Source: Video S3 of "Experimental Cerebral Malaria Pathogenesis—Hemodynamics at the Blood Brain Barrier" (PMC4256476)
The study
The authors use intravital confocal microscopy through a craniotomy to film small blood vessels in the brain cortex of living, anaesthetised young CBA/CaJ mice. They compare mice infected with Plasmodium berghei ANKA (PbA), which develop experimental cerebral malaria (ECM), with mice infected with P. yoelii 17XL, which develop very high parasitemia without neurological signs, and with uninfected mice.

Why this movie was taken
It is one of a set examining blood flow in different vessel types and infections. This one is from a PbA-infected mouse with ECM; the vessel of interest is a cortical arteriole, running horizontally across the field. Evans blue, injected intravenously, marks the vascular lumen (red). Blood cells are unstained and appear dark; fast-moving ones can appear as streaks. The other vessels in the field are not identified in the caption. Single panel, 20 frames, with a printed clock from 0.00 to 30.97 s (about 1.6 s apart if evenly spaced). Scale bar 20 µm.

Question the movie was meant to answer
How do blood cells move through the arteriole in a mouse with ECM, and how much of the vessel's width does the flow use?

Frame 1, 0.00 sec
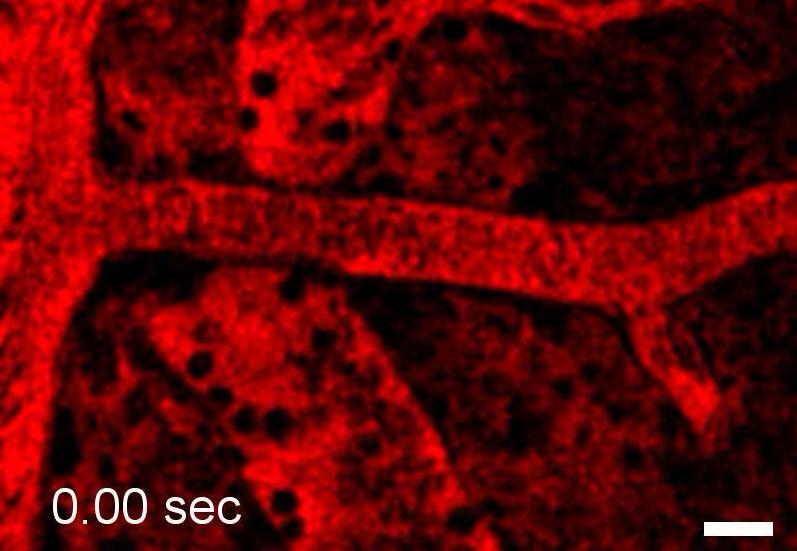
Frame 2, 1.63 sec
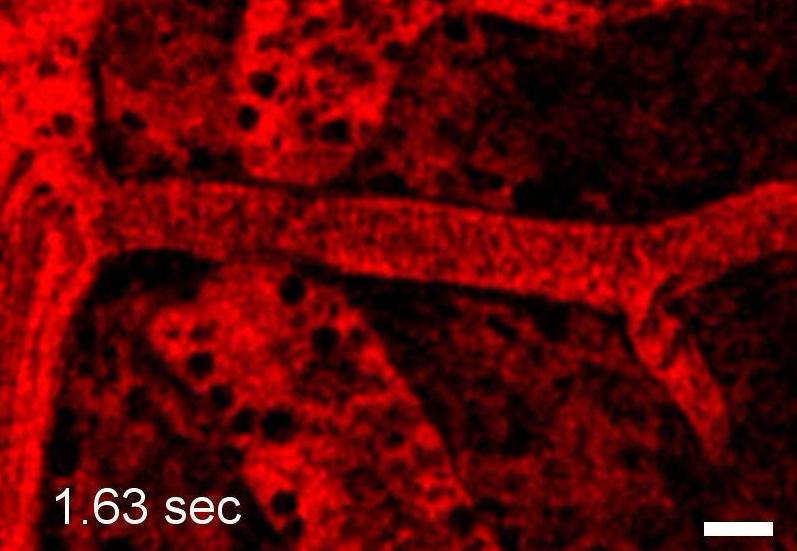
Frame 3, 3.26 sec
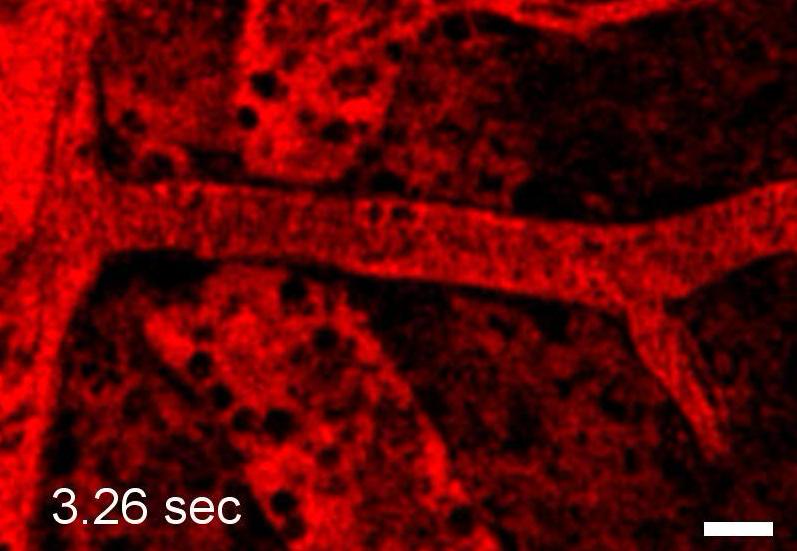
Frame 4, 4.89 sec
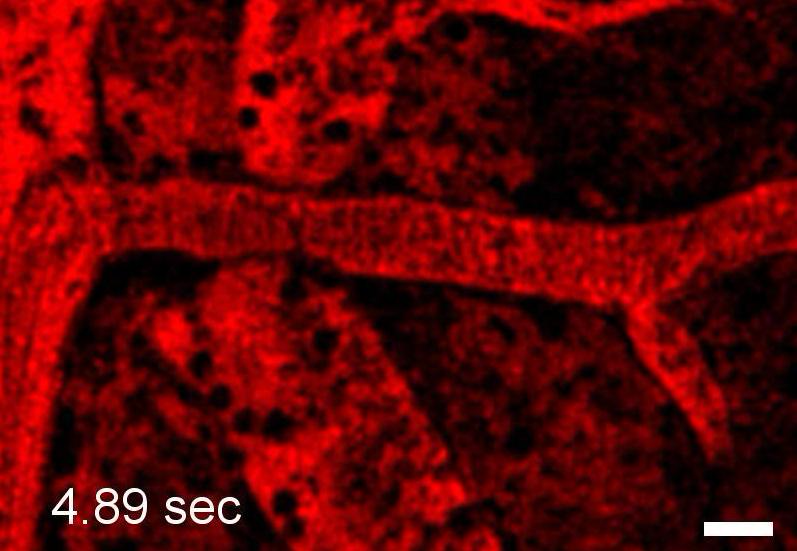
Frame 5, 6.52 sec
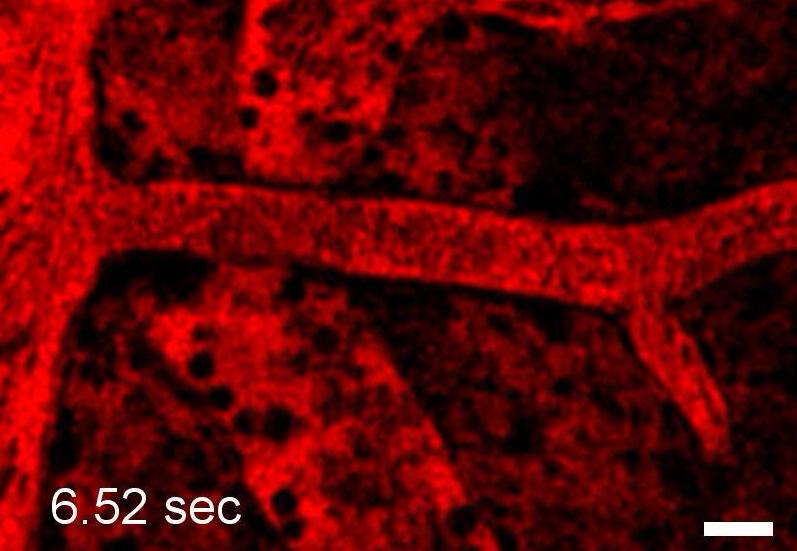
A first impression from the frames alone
The upper trunk may be a low-flow or reversing connecting segment between arterioles. The upper trunk repeatedly becomes plasma-rich with resolved dark cells (for example frames 2, 4, 9, 12, 15, 17 and 19), while a streaked stream turns between arteriole and lower trunk. At other times streaks line it (frames 3, 5, 11, 13 and 16). Pial arterioles are known to have collateral connections where flow can be slow or reverse. A shifting balance point near this junction would explain both intermittent slowing and a boundary at nearly the same site. ECM resistance could move such a point, but neither flow direction nor trunk type is known here.

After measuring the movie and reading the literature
Slow limb at a junction; reversal not shown
Beside a brain arteriole in one mouse with cerebral malaria, the upper limb of a joining vessel often holds slow blood cells while nearby flow is fast; no clear reversal was seen, but most frames are too weakly marked to show a direction.

First, the limits. The deciding test, signed line scans in all three limbs, does not exist. Absolute flow direction could not be calibrated: the venular test failed its tissue control. Only 4 of 20 upper-limb frames have a slant larger than tissue noise. There is one movie, one mouse and no matched control.

The observation is real. Left of the arteriole, the upper limb of a wide vessel shows resolved cells in bright plasma in 8 of 20 frames, long streaks in 6, and mixed texture in 6 (by eye). Drift and brightness do not explain it.

Cell shape depends on the scan. In these movies cells in horizontal vessels look like upright stripes, and cells in oblique venules stand near vertical rather than along the vessel. I infer that the fast axis runs up the page, so equal x means nearly equal time, fast vertical cells become streaks, and slant reflects the sign of vertical motion. S1 fits: its leukocytes move one way and its streaks lean one way in 71 of 71 frames.

The low-flow half has moderate support. At equal x, the lower limb is more streaked in 17 of 20 frames at a 14-px lag (p=0.0014), but the difference is not significant at 20 px (14 of 20, p=0.06) or 28 px (13 of 20, p=0.19). The lower limb is itself slow in about seven frames.

The reversing half is not supported, nor excluded. Lower-limb cells lean one way in 20 of 20 frames. In the upper limb, 4 of 20 frames lean significantly, all the same way, and none the other; of the ten longest segments, 8 agree and 2 oppose, one of them (frame 7) clearly though faintly. Slow or brief reversal would be missed.

The collateral part is untested: the vessel tree lies outside the field. So is the cause of the fluctuation. Lower-limb contrast alternates between frames (p=0.005, post hoc), but its spectral peak is p=0.15 and the upper limb shows neither. A see-saw between limbs failed at equal x. Nothing links this to ECM.

The source paper uses the movie only for the horizontal arteriole and calls its flow normal; Figs 1, S1, S2 and Table S1 add nothing on this limb. The same laboratory's earlier paper describes a slower upper branch beside fast lower and right branches, read by ovals and streaks. What remains new is the intermittent switching of one limb in this field: an ordinary finding, scored low.

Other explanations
1. Reversing or stagnation-point segment: about 12%. For: a slow limb; one opposite, faint upper segment in frame 7 (+14 degrees); 16/20 frames unsigned. Against: 0/20 upper frames significantly opposite, 4/20 significantly the same as the lower trunk. Not detected, not excluded.
2. Steady-direction connecting or collateral segment: about 15%; cannot be told from the best explanation, because the vessel tree and the trunk's left wall are out of view. The paper places its analysed vessels below the pia, which weakens a pial collateral but was not checked for this field.
3. Scan or depth effect as main cause: about 8%. Against: upper and lower differ at equal x at short lag, and upper brightness stays 192-215. For: longer lags are not significant; the two windows have different wall slopes; saturation is 6-15% in the upper trunk; the authors' processing included deconvolution software.
4. ECM-specific resistance shift: untested; one mouse and no arteriolar control movie.

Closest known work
Nearest: PMC3486917 (opened by passages; same laboratory, 2012). Its velocity figure legend describes a PbA vessel with high velocity in the lower and right branch and slower flow in the upper branch, cells shown as ovals when slow and streaks when fast because the scan is slow; a P. yoelii vessel shows an abrupt velocity rise. Same: unequal limb speed, same readout, sudden change. Left as new here: intermittent switching of one limb, arcs at the junction, and the slant reading; no new mechanism.
PMC10621965 (opened by passages): simulated mouse leptomeningeal collaterals have low residual baseline flow; directions change after arterial occlusion. Differs: model, stroke.
PMC3688552 (opened by passages): lower flow velocity and wall shear stress in ECM pial microvessels. Differs: no branch-level switching or reversal in the passages read.
PMC7067739, PMC11526934 (search abstracts only): stroke collaterals.

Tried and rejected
Upper-lower see-saw: rho -0.48 p=0.03 (streakiness) and -0.45 p=0.049 (contrast), but -0.40 p=0.08 (contrast, other windows), -0.25 p=0.29, 0.22 and 0.33 p=0.36 and 0.16, and -0.12 and -0.23, p=0.62 and 0.33 at equal x. Not established.
Streaks along vessel axis as true paths, and slant relative to the wall: dropped, slant must be taken from vertical.
Absolute direction from S3 venule leukocytes: failed its tissue control; upper venule also p=0.62. S1 scan sign cannot be carried over, as rotation may differ.
Small branch slant: 11/20, uninformative. Arteriole slant 9/20.
Fast axis by pixel noise width: tissue about equal in x and y, uninformative.
One run returned no output, repeated lighter.

